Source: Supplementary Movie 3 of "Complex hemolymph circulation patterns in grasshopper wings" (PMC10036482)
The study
The authors inject fluorescent particles into live adult American bird grasshoppers (Schistocerca americana), film them by fluorescence microscopy and track them to measure hemolymph movement in the wings and body. The insect is restrained at rest, with its wings spread flat between glass slides.

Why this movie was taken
The wing was divided into five regions, and this movie covers one, the hindwing "membrane" region near the leading edge, between the subcosta and radius veins. Images are greyscale; the injected tracers are neutrally buoyant green-fluorescent polystyrene particles, 3 and 6 µm. A wing map at the top marks the filmed area. Two views: left, wider (1.92 µm per pixel, scale bar 400 µm); right, closer (0.82 µm per pixel, scale bar 200 µm). Costa, subcosta and radius are labelled from top to bottom; wing tip is left, wing base/body right. An arrow with an inset cartoon refers to tracheae (air tubes) in veins; a green arrow marks nerve branches. Both recorded at 20 frames per second, 593 frames, playback labelled 30; no running clock.

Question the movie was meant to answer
How, if at all, do particles move in the membrane region and neighbouring veins, and do other structures there change over time?

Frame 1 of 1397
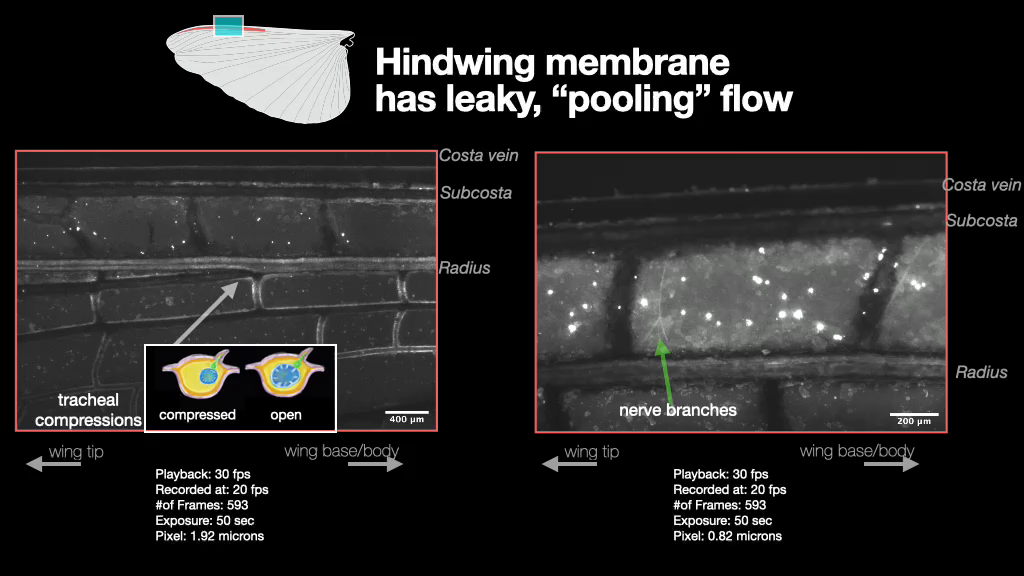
A living grasshopper hindwing is a thin sheet of two cuticle layers, stiffened by tubular veins that carry hemolymph and often a trachea and nerve as well. In insects generally, the dorsal vessel, thoracic wing hearts and abdominal pumping drive hemolymph out along leading-edge veins and back through trailing ones, supplying sensory neurons and keeping cuticle hydrated. Flow is usually pictured as confined to the veins, with the membrane between them fused and dry. The neutrally buoyant tracers test that here, because they should go wherever hemolymph can carry them.

Hemolymph has evidently left the veins in this region: tracers lie scattered across the membrane between subcosta and radius, singly and in apparent clumps, while the panels behind the radius hold few comparably bright ones. The two cuticle layers must therefore be separated enough to admit 3–6 µm particles, forming a shallow sinus. Its hazy glow may come from living epidermis, hemolymph or cuticle autofluorescence. Dark crossveins divide the sinus, and a fine forked nerve crosses it, so this membrane contains innervated tissue. Bright lines along the radius and the crossveins behind it are probably tracheae or vein walls. One frame cannot show whether tracers are drifting, oscillating or stuck, or whether the tracheae change calibre.

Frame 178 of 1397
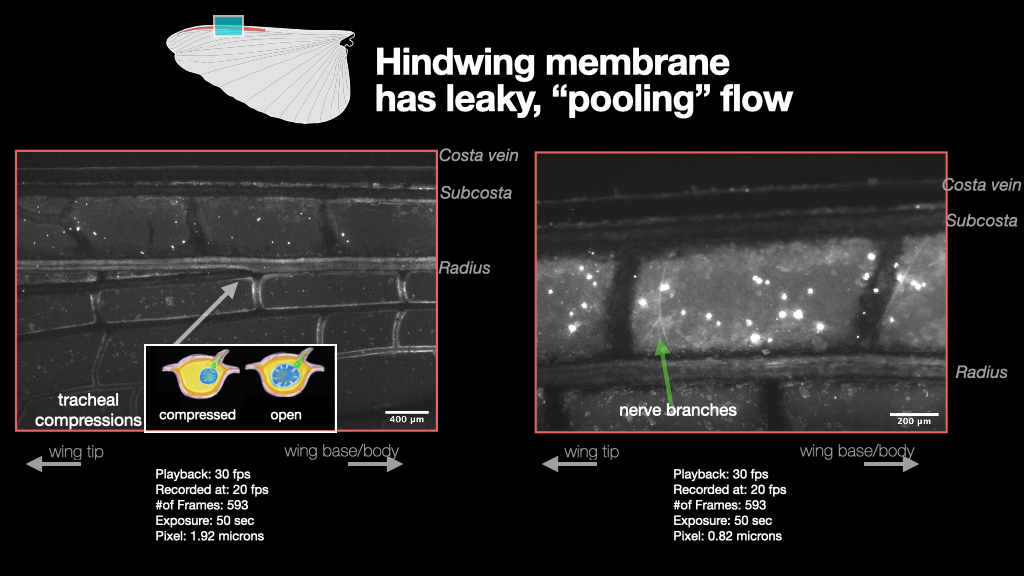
The sinus exchanges hemolymph with the subcosta in both directions, through a corner beside the nerve. In the first second a tracer slides along the nerve into the vein, hovers, then drops back into the sinus. Later a small tracer and then a large clump travel tipward along the subcosta margin, leave at the same corner and streak toward the body at roughly 1.4 mm/s. The radius clump also moves tipward, almost stalls, then turns along the nerve toward the subcosta. Flow is thus mostly tipward inside the sinus and baseward in the vein that drains it.

The drive is pulsed. At about 1.7 and 6 s the whole tissue, stuck tracers included, jolts 1–2 µm, mainly tipward. The first jolt coincides with the tracer dropping back and a forward step of the radius clump; the second precedes that clump's restart. A rhythmic body pump, out of view, could do this.

Many mid-panel tracers hold their positions, probably stuck to epidermis or caught where the cuticle layers lie close. The nerve stays in place. The wide view is a still image so far, so it cannot show whether tracheae change.

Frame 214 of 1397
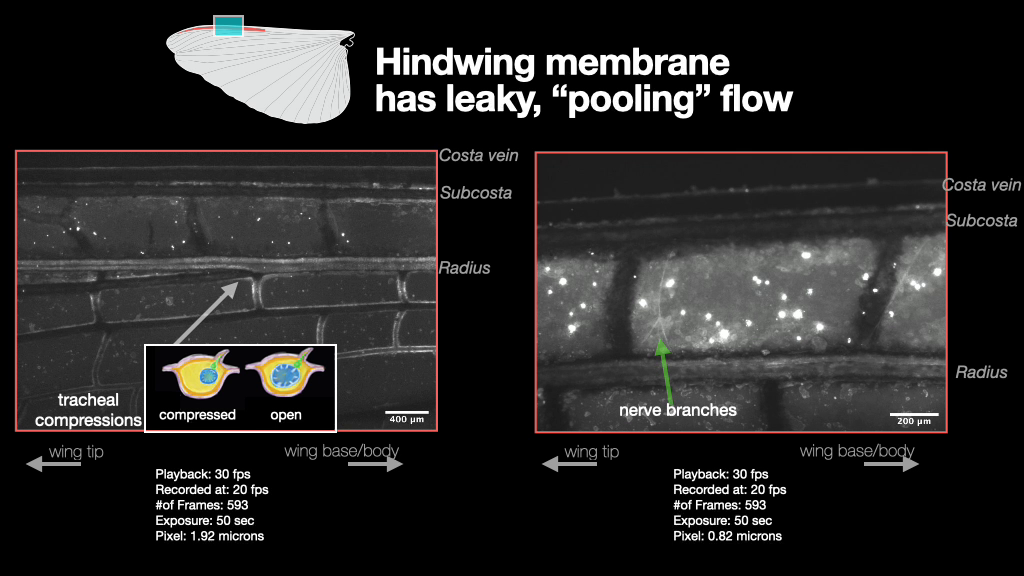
Hemolymph is now seen feeding the sinus from a crossvein, which makes "leaky" flow more concrete. A small tracer near the radius end of the basal crossvein creeps out of it, then speeds up tipward along the radius margin. A streak along the same crossvein marks one moving much faster. Another tracer then appears at the crossvein's radius end, consistent with flow toward the radius, though the link is inferred. The crossveins therefore do not simply divide the sinus, as I first put it; this one communicates with it.

The large tracers or clumps along both margins also move tipward, with the subcosta-side one covering roughly twice the distance of its radius-side counterpart. Both slow late in the interval, around a third tissue jolt that shifts even stuck tracers about 2.5 µm tipward. The pulses, roughly 4 s apart, therefore seem to pace the creep, although the newcomer accelerates meanwhile, so local resistance matters too. Mid-panel tracers otherwise stay put, as does one in the crossvein, favouring adhesion or trapping there. No tracer visibly reverses. The tracheae cannot be judged in the wide view, which is still a held image.

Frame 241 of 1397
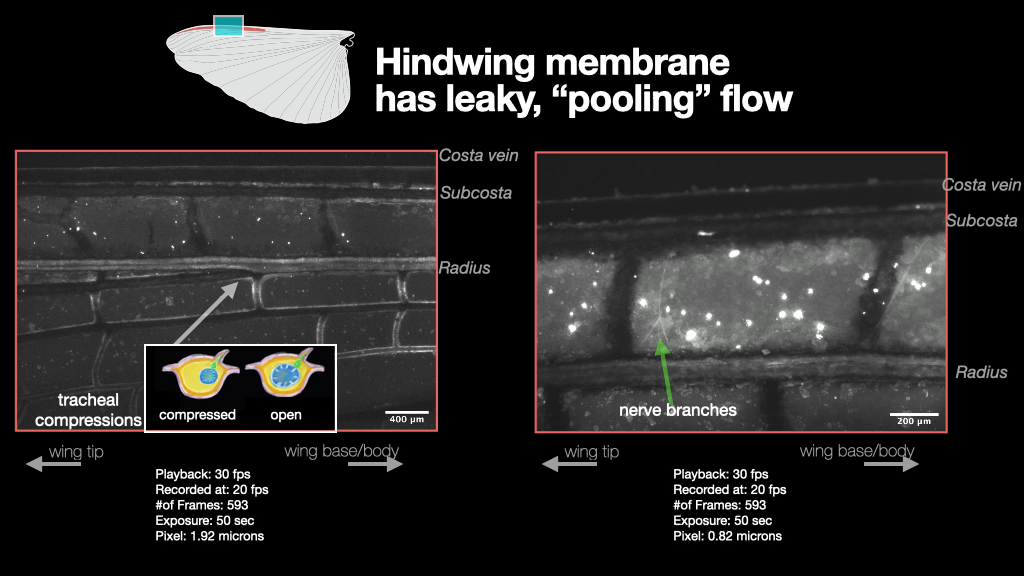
Hemolymph drains from the sinus back into the subcosta again, completing a route across the membrane. The large tracer clump beside the nerve creeps toward the subcosta, then vanishes from the panel just as a similar clump appears in the vein directly alongside. That clump then streaks toward the body. The crossing itself falls between frames, so its identity is inferred, but it uses the corner through which earlier tracers left, which makes a fixed opening there likely.

Behind it, another tracer on the subcosta margin barely moves at first, then accelerates tipward for about 290 µm. The radius-side clump shifts roughly half as far and stalls while the other is moving fastest. The general restart follows the tissue jolt near 10 s, but the different timing of the two still needs unequal local resistance or intermittent trapping. A smaller tracer seems to leave the radius margin and cross near the nerve, hinting at cross-panel flow. Mid-panel tracers stay fixed. The held wide view says nothing about the tracheae.

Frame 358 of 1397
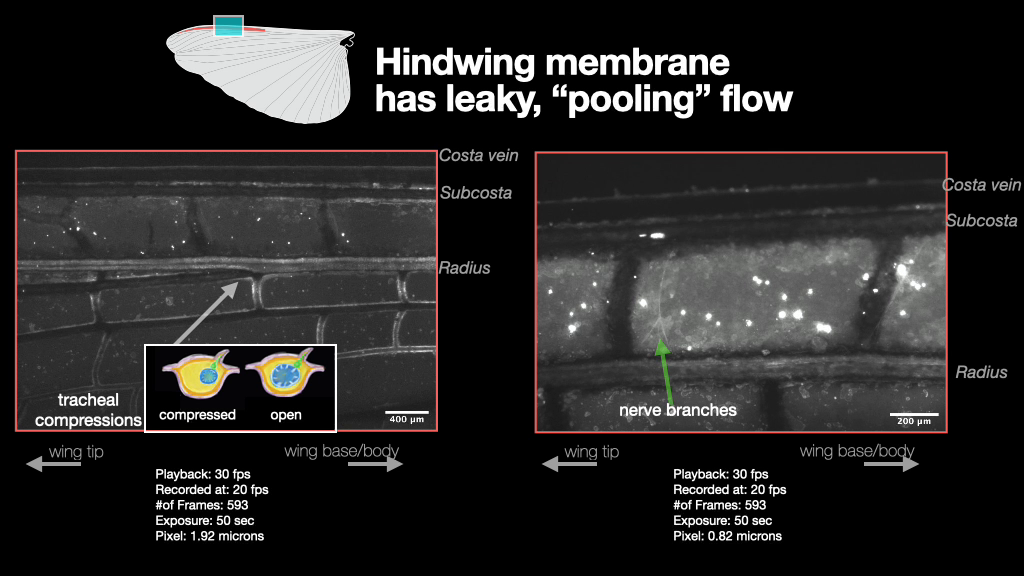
Hemolymph drains two more clumps through the corner beside the nerve, and the subcosta that receives them reverses briefly. The subcosta-margin clump runs to that corner and disappears as a streak sets off baseward in the vein, starting near 1.4 mm/s and slowing to about 0.7 mm/s. The large clump that had stalled near the radius moves along the nerve, nearly stops as the tissue jolts near 14.4 s, veers baseward, then leaves by the same corner.

At that jolt a bright tracer drifting in from the tip turns round, is carried about 300 µm tipward out of view, and returns baseward within half a second. Near the next jolt, at about 17.4 s, a vein tracer is again carried tipward, by about 400 µm. Vein flow is thus tidal, net baseward, and turns with the pulse.

Supply continues. A tracer emerges from the radius end of the basal crossvein, slows and stops against a stationary clump, which suggests that adhesion or a narrow spot builds the clumps. In the basal panel a new clump arrives beside the crossvein. The held wide view cannot show the tracheae.

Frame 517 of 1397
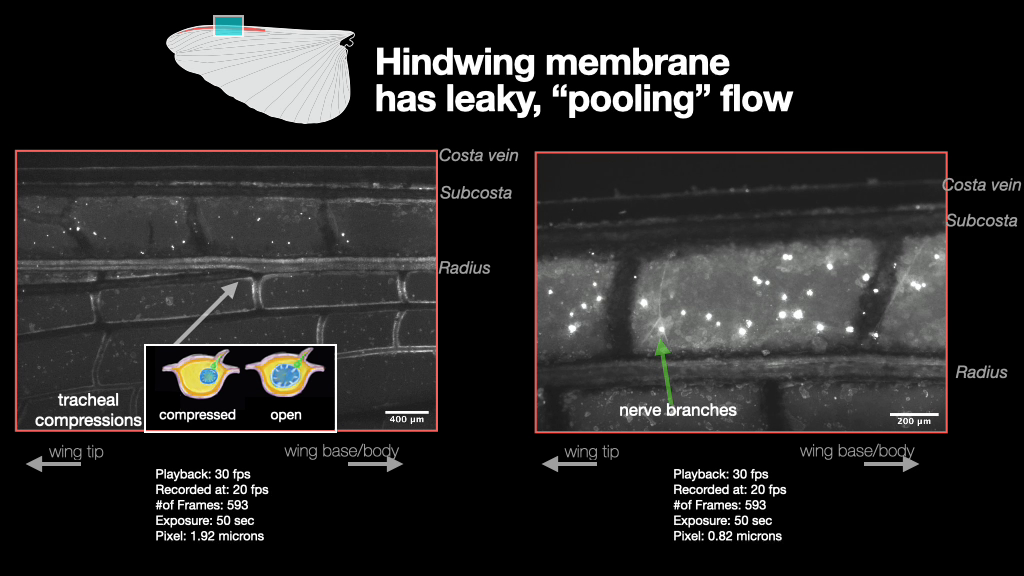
Hemolymph links neighbouring panels in series, passing tipward through the crossvein. A tracer creeps along the radius margin of the basal panel, then speeds up; bright tracers next appear inside the crossvein and at its radius end in the main panel. That hand-off is inferred, but it suggests the crossvein relays fluid from the panel behind as well as supplying it from within.

A pulse breaks up the basal clump. As the tissue jolts near 21 s, the clump slides along the crossvein away from the subcosta and splits. One part lodges partway along the crossvein; the other reappears at the subcosta end and vanishes just as faint streaks pass in the vein, so it probably drained there. More tracers enter the main panel from the crossvein's subcosta end and creep tipward, two ending up side by side.

On the radius side, part of a stationary clump breaks free, travels about 300 µm and stops against a fixed tracer. Another halts at the nerve fork. "Pooling" is probably repeated capture and release. A tracer between costa and subcosta drifts baseward, then turns tipward at the next jolt. The held wide view cannot show the tracheae.

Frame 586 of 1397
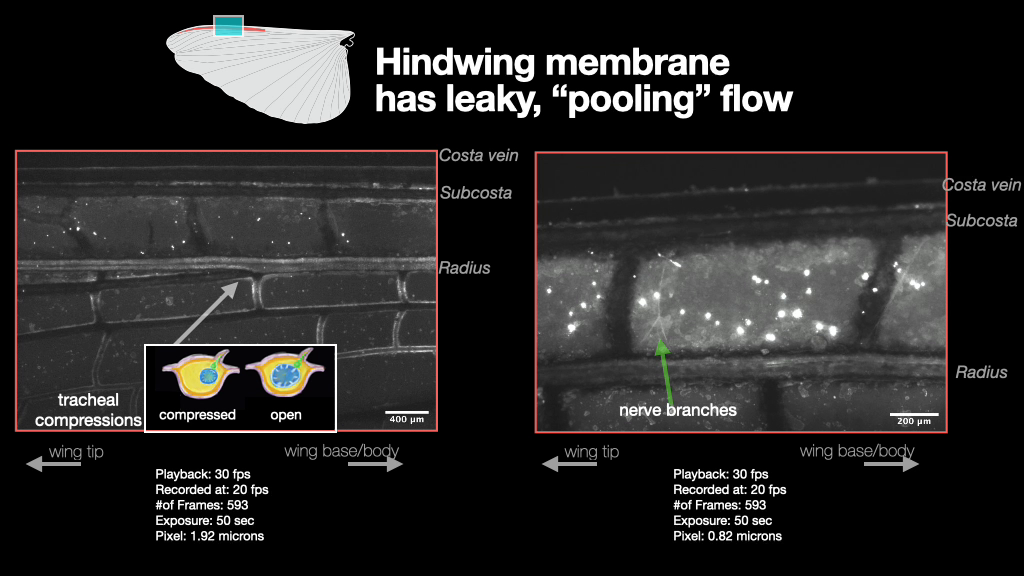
The outlet beside the nerve passes hemolymph both ways. Of the pair that had lodged on the subcosta margin, one tracer accelerates about 500 µm to this corner, enters the adjacent vein and drifts briefly baseward. It then turns, comes back through the corner and slides down into the sinus, before leaving for the vein again. A tracer between costa and subcosta turns tipward and then baseward at the same times, so the return is a pressure reversal in the veins, probably another body pulse, and not a local eddy.

The second of the pair follows in jumps and pauses, stalling during the reversal, and ends at the corner as a streak. The tracer halted at the nerve fork breaks free and moves about 140 µm along the nerve toward the subcosta, slowing as it goes. Along the radius, one tracer merges with a stationary clump, then emerges and continues tipward while another comes to rest behind. A third tracer drifts off the subcosta margin and stops mid-panel.

These staggered releases show that local resistance and reversible adhesion act on top of the shared pulse. The held wide view cannot show the tracheae.

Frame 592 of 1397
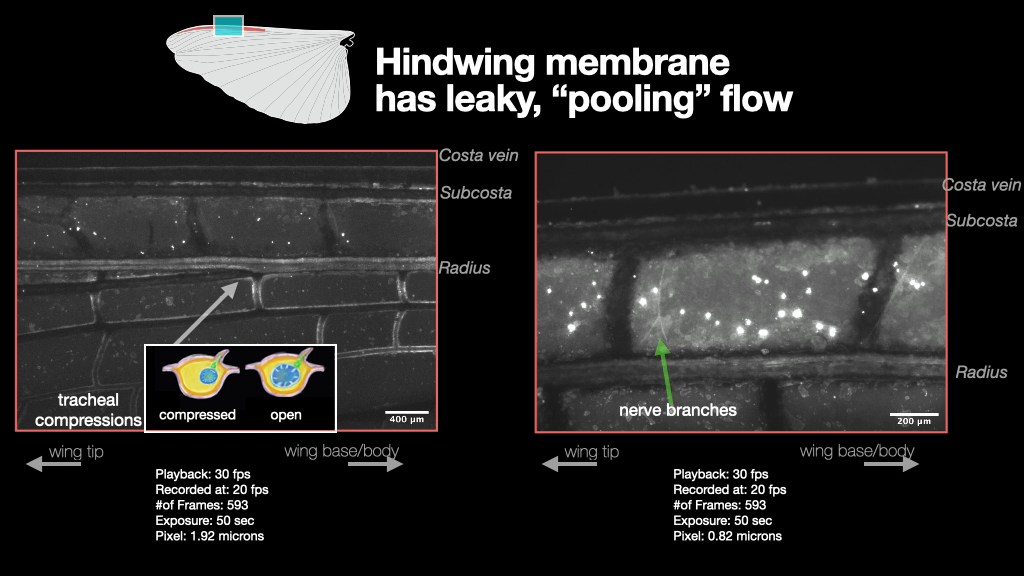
Hemolymph carries the lagging tracer of the pair out through the corner beside the nerve, and flow then sweeps it toward the body. The bright streak at this outlet disappears from the sinus just as a similar streak appears in the subcosta directly alongside; shortly afterwards, a streak lies about 400 µm farther baseward. The tracer that had been drawn back and released just before runs ahead of it in the vein, also baseward. The doubled look of the later streak may come from frame blending.

Repeated passage at the same corner makes a local opening into the subcosta more likely than random leakage, and this exit belongs to the baseward phase that follows the brief backflow. Over the same moments, the tracers elsewhere in the panel, including the one recently released along the nerve, do not visibly move. The vein therefore flows far faster than the sinus it drains, probably because the shallow, tissue-lined space has much higher resistance. The wide view remains a held image, so the tracheae cannot be judged.

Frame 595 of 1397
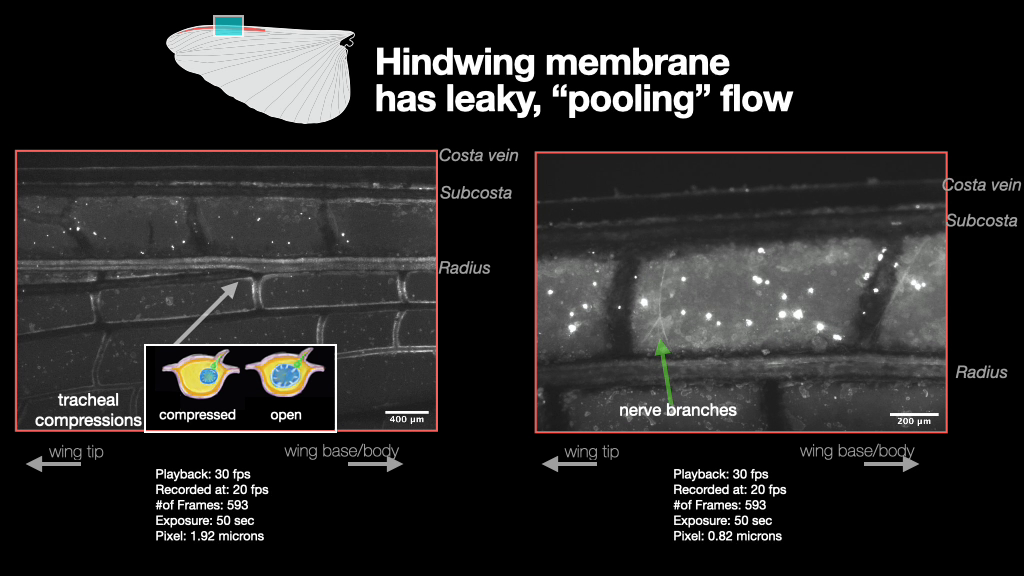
This change is probably not hemolymph movement. The recording has 593 frames, so the close view seems to have restarted; the wide view has not played at all yet. Tracers across the panel switch position together within a few frames, without streaks, including ones that had been motionless. Any close-view events that repeat from here would not be independent evidence.

The jump does allow a start-to-end comparison of the sinus over about 30 s at the stated 20 frames per second. Most mid-panel tracers occupy the same sites at both times, so they were held throughout, probably by adhesion or narrow gaps. The mobile population turned over: the two bright clumps at the radius margin and the tracer beside the upper nerve are present only at the end, whereas one on the subcosta margin and two at the subcosta end of the basal crossvein are present only at the start. That fits pooling, with supply, local retention and drainage coexisting. Nothing so far tests the tracheae, because the view that labels them is a held image.

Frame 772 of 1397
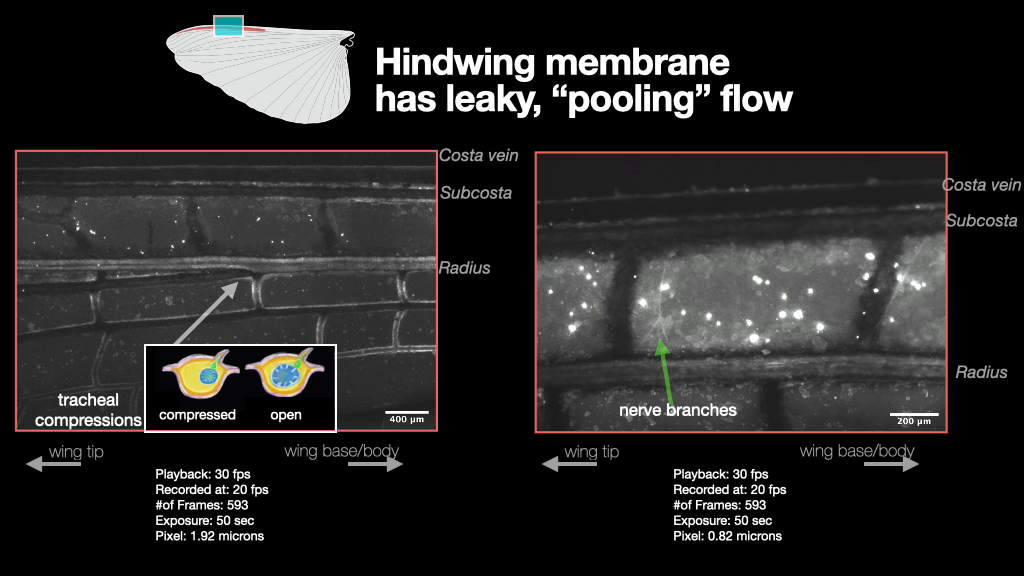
The wide view now starts to play, and tracheae beside the radius compress twice, about 3.5 s apart. At the labelled branch the boundary of the tracheal band shifts by roughly 13 µm, and the radius just basal to it brightens, each time for a little under a second. As they compress, tracers along the sinus's radius margin are kicked 100–300 µm tipward; after the first kick they run back baseward. Hemolymph therefore surges into the wing as the tracheae shrink. The pump is out of view; in this species heart-region pulsations and abdominal tracheal compressions run faster, at 0.8–1.0 Hz [PMC2672055].

The close view replays its first 9 s, so its transfers are not new. A large clump emerging beside the basal crossvein accelerates tipward along the subcosta margin and leaves at the outlet, where streaks follow in the vein. The radius clump speeds up, almost stalls while the subcosta clump runs fastest, then turns along the nerve toward the subcosta. Replacements arrive along the radius margin and at the crossvein's subcosta end. Mid-panel tracers stay trapped.

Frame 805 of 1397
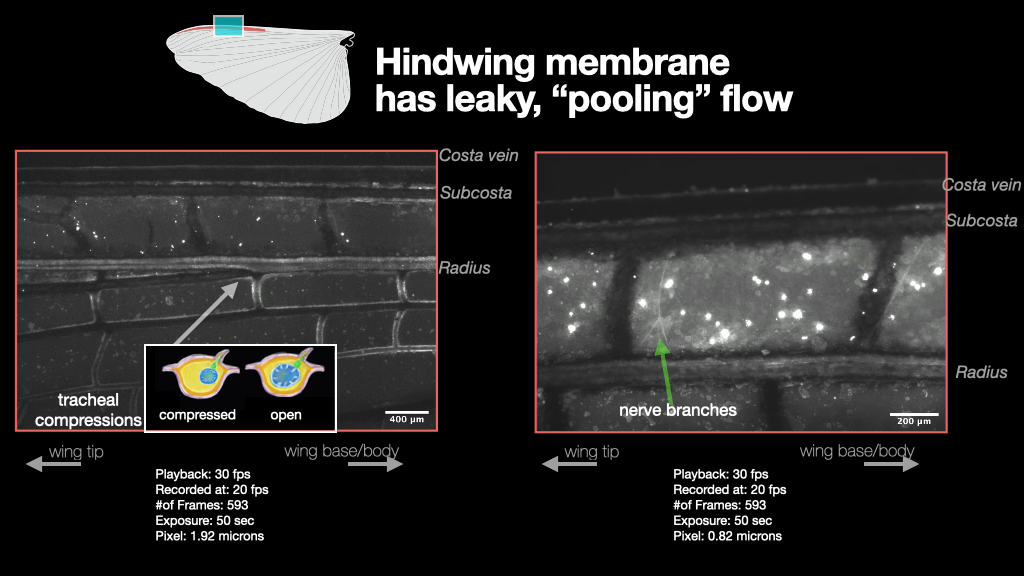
With the tracheae open again, hemolymph in the wide-view sinus recoils toward the body. Tracers along the radius margin that the last compression had kicked tipward run 340 to about 480 µm baseward and end beyond where they started. Each pulse is thus a tipward kick followed by a larger baseward return, which ratchets tracers toward the wing base. No new compression occurs in this interval.

The close view is replaying the tipward transfers of frames 178–214. The large clumps on the two margins, about 260 µm of travel beside the subcosta and 120 µm beside the radius, both drop to less than half speed at about the same time, around a tissue jolt. That points to a shared pulse.

Local conditions still matter. A smaller tracer starting just behind the radius clump slips past on its vein side and ends ahead of it. The bigger clump probably drags on the tissue lining, or the smaller one takes a less obstructed lane. Meanwhile, the tracer from the basal crossvein's radius end speeds up, and another, streaked tracer appears at the same inlet, supporting repeated supply there. Most mid-panel tracers stay trapped.

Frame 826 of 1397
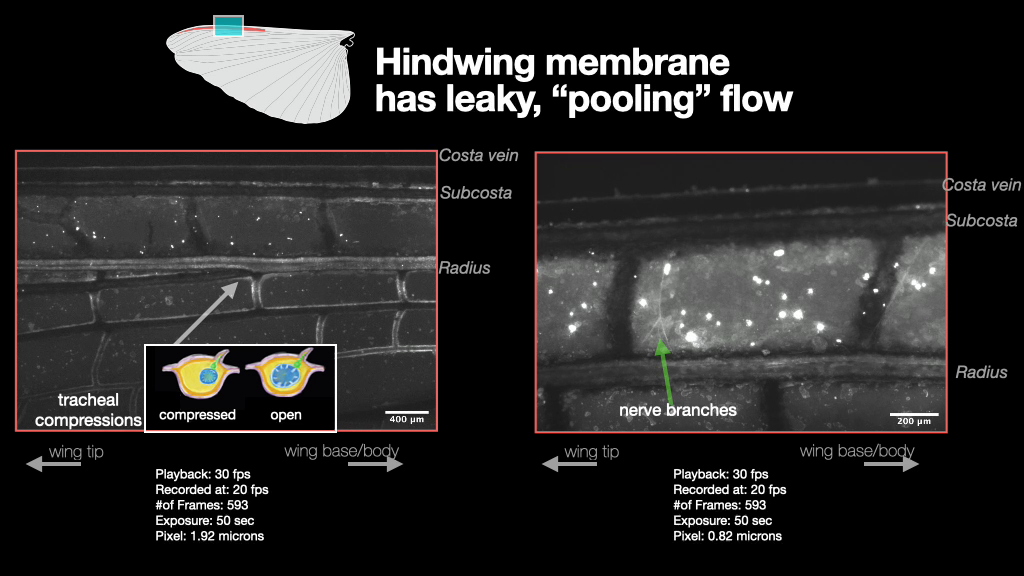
A third tracheal compression begins in the wide view at the end of this interval, and hemolymph again surges tipward with it. As the labelled branch shrinks, tracers along the radius margin that had almost come to rest snap about 100–200 µm tipward, and one inside the radius starts the same way.

The close view is replaying frames 214–241, so its transfers are not new, but the closer sampling shows a near-shared restart just after a tissue jolt. The three large clumps, on the radius margin, on the subcosta margin and beside the nerve, begin almost motionless. The radius clump moves first and travels about 140 µm tipward before slowing. The subcosta clump starts slightly later and covers about 110 µm at a steadier pace. The nerve clump creeps about 65 µm toward the subcosta and is speeding up at the end, still inside the sinus.

Slowing around each jolt and resumption after it fit a pulsed driving pressure. The staggered starts and unequal distances still need local resistance or adhesion. The two views are separate recordings, so their pulses cannot be matched in time. Mid-panel tracers stay trapped.

